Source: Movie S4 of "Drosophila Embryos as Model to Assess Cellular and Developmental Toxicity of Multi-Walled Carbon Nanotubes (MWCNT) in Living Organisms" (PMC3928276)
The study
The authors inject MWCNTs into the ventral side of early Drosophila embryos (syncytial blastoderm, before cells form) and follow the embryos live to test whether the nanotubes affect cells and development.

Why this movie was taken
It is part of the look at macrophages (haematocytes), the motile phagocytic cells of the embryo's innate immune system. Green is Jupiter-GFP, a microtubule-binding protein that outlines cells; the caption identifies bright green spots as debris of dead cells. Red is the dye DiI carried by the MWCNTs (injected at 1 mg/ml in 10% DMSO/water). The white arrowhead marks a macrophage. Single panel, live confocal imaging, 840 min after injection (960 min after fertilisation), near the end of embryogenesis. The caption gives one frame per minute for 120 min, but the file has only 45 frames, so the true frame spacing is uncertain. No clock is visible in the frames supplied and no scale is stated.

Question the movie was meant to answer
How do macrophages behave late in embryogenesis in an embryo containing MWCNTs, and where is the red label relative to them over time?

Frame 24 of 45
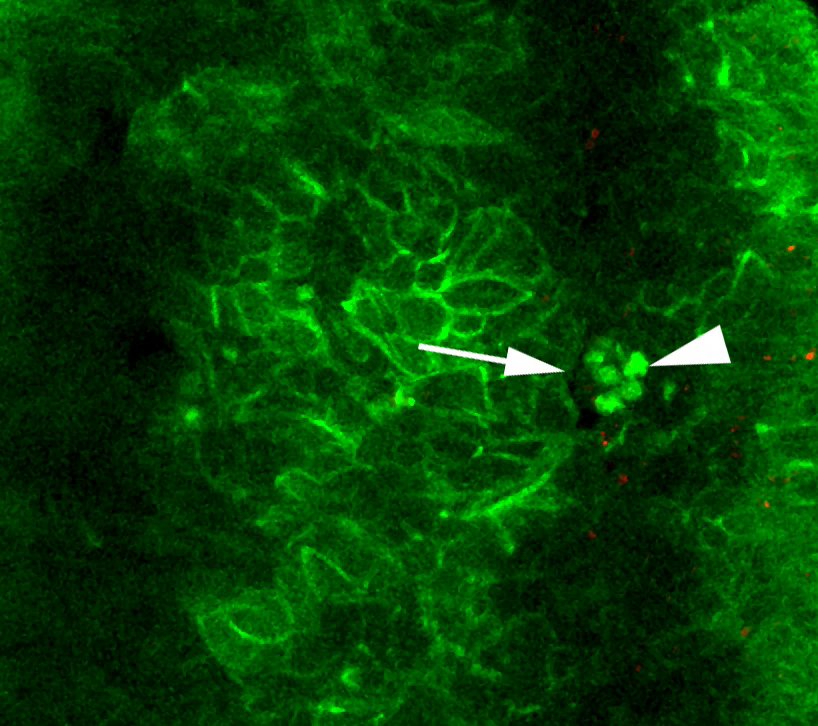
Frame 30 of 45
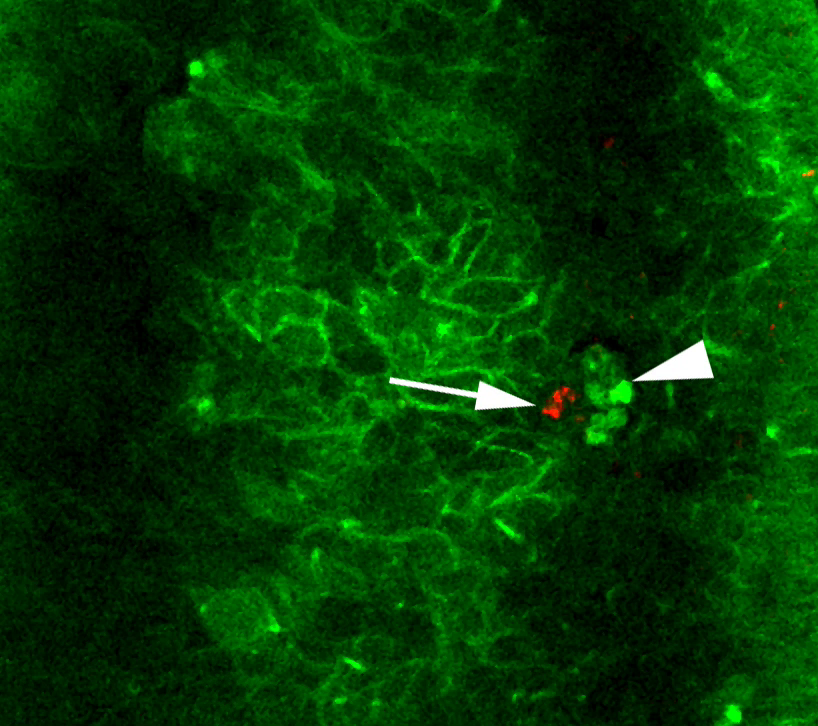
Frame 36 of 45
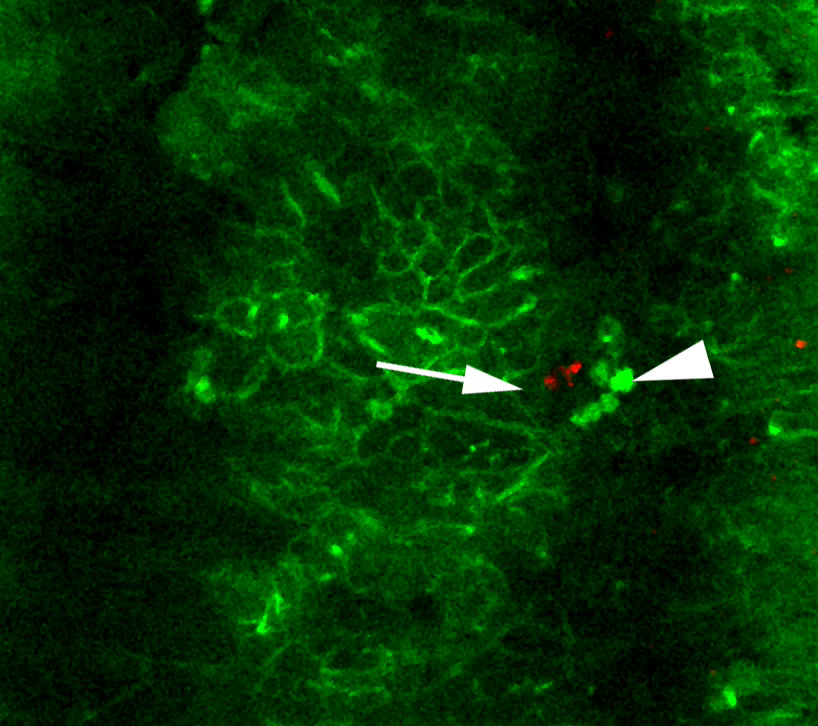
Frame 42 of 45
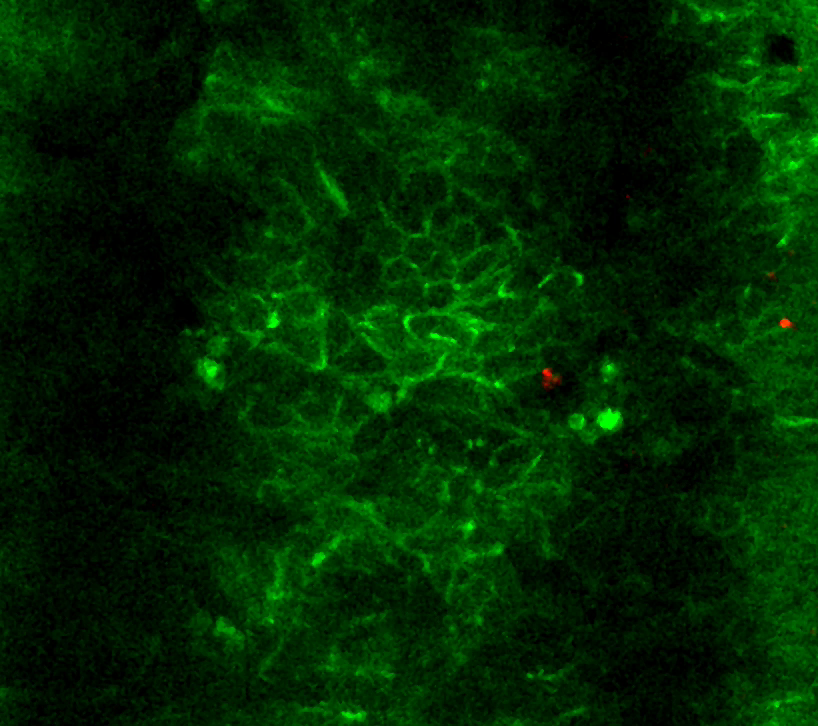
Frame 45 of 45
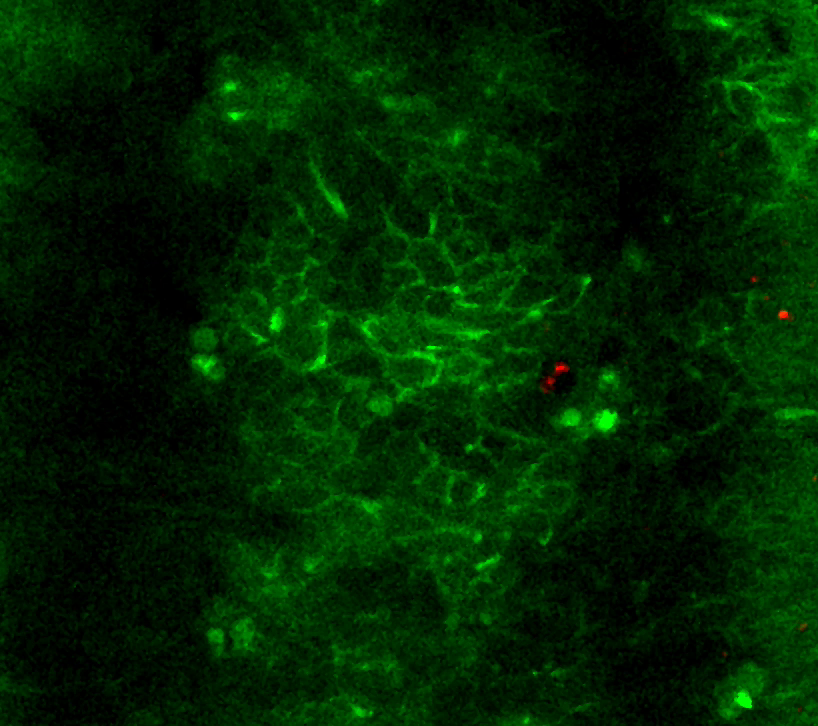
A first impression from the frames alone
Large DiI cluster joins the debris rosette, travels with it and stays separate from the main debris. Seen: in frame 24 no large DiI cluster lies beside the rosette. By frame 26 one does, larger than any punctum nearby, and it follows the rosette's outward and backward shifts through frame 45 while the cell mass barely moves. It touches the debris through a bridge of puncta in frames 26-28 but never fills or coats the main bodies. Inference: one macrophage may sort nanotubes and corpses into different compartments. The background reports only where label and debris are, so co-transport with segregation is the strongest lead here. Attachment to the cell surface remains possible.

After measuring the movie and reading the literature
Nanotube clump and corpse debris travel together, separately
In one late fly embryo, a large clump of red-labelled nanotubes comes into view beside the dead-cell debris of one immune cell and moves with it without merging with the main debris, but whether it lies in its own compartment, on the surface or in a second cell is untested.

The deciding tests cannot be run here: there is no membrane or lysosome marker, no full z-stack and no dye-only macrophage control. What follows concerns one cluster in one movie.

Late fly embryo macrophages carry several corpses while moving. This one shows as a rosette of bright green bodies. The first reader reported that a large red cluster, the dye marking nanotubes, joins it and travels with it without mixing.

The observation holds. Red beside the rosette goes from 4 to 383 pixels between frames 25 and 26. From frame 29 to 45 cluster and brightest debris body move in step (r = 0.78; none of 20,000 shuffles matched) over about 160-175 pixels each, against 24 for the neighbouring cell mass. A separate debris body elsewhere does not follow (r = -0.35). Cluster and main debris overlap in 0 of 20 frames.

Several results limit the story. The arrival is a jump in a recording of at most three planes over 2 um, so 'joins' is too strong. In most of the first 20 frames red does sit on a debris body. The pair turns by about 55-61 degrees and its vertical positions do not correlate. A green-dark pocket develops at the cluster, in the top 6% of nearby sites in 9 of 9 frames 37-45, but comparable or larger dark gaps without the cluster occur nearby. A dark strip separates cluster from debris late, as a vacuole or a gap between two cells would.

My best reading is one macrophage carrying the aggregate in a compartment or lobe apart from its corpses (about 50%). Two touching macrophages (22%) and surface or extracellular attachment (20%) remain live. Sorting is a mechanism the movie does not test: separate arrival or unfused phagosomes would look the same.

Movie S3, the only other macrophage movie, has no such event. Of its three marked cells, one holds a red focus away from bright green, one shows the two mixed and one is unclear.

The paper already reports that macrophages hold debris and 'also show an accumulation of MWCNTs', with the same arrow, and calls them attached to debris. All four figures were viewed; none plots or shows this. Sorting of joined cargoes into different vesicles is in print for bacteria on apoptotic cells, while fly apoptotic and necrotic phagosomes can fuse. What is left as new is one unmarked, in vivo example with nanotubes: a real sighting, a modest lead, and an unproven mechanism.

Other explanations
1. Two touching macrophages, one with nanotubes and one with debris (about 22%). For: rotation, widening gap and the dark strip between them. Against: step coupling r = 0.78; no complete second outline seen.
2. Aggregate on the macrophage surface or in an extracellular pocket (about 20%). For: its edge meets the cleft in frames 26-27; extracellular-looking dark gaps are common in the field. Against: carried for 20 frames, and the pocket stays with it.
3. Same phagosome, separated only by optical section (about 5%). For: thin slab, early colocalised red, bridge. Against: 20 of 20 frames without overlap.
4. Drift, splice, bleed-through or arrow artefact (about 3%). Mass drift is about 1.6 px per step against 11-13 px for the objects; frame differences at 25-26 are ordinary; bright debris is almost black in red.
In all readings red is DiI, which may have left the nanotubes.

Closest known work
Nearest opened: PMC13645013 (passages). Macrophages given bacteria stuck to apoptotic material sort them during uptake; about 80% of vesicles hold one cargo and 15-20% are mixed. Same: two cargoes, often joined, mostly kept apart. Differs: bacteria, mammalian cells in vitro, LAMP1-marked vesicles, many cells. What is left as new: one in vivo fly example with nanotubes as cargo, without a compartment marker.
PMC3928276 (source, opened in passages): same movie; reports debris plus nanotube accumulation, not their separation or movement.
PMC7612538 (opened in passages): fly embryo macrophages stay motile with several corpses; apoptotic and necrotic phagosomes can fuse. No nanotubes.
PMC2634966 (abstract opening only): uncoated single-walled nanotubes are poorly recognised by phagocytes; phosphatidylserine coating makes them recognisable. Uptake, not compartments.
PMC3485219 (abstract opening only): compares maturation of apoptotic-cell and IgG-particle phagosomes.

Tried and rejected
Drift or whole-field motion: rejected and by control objects, of which only the far-left debris body is a clean track. First registration script failed on a software argument and was rewritten. Gradual build-up from nearby puncta: not supported by the one-frame jump. Bleed-through: not seen. Rigid attachment: rejected. Red never on debris: rejected by frames 1-20. First pocket estimate (857 px in frame 45) included red pixels; excluding them gives 428 px. My earlier statement that it beat the 95th percentile in every frame 37-45 is narrowed to the 94th. The pocket as proof of a vacuole: withdrawn, since similar dark gaps occur elsewhere. Fall in red as digestion or expulsion: not pursued, since green also fades. Absolute size and speed: not given, as no scale or reliable clock exists.

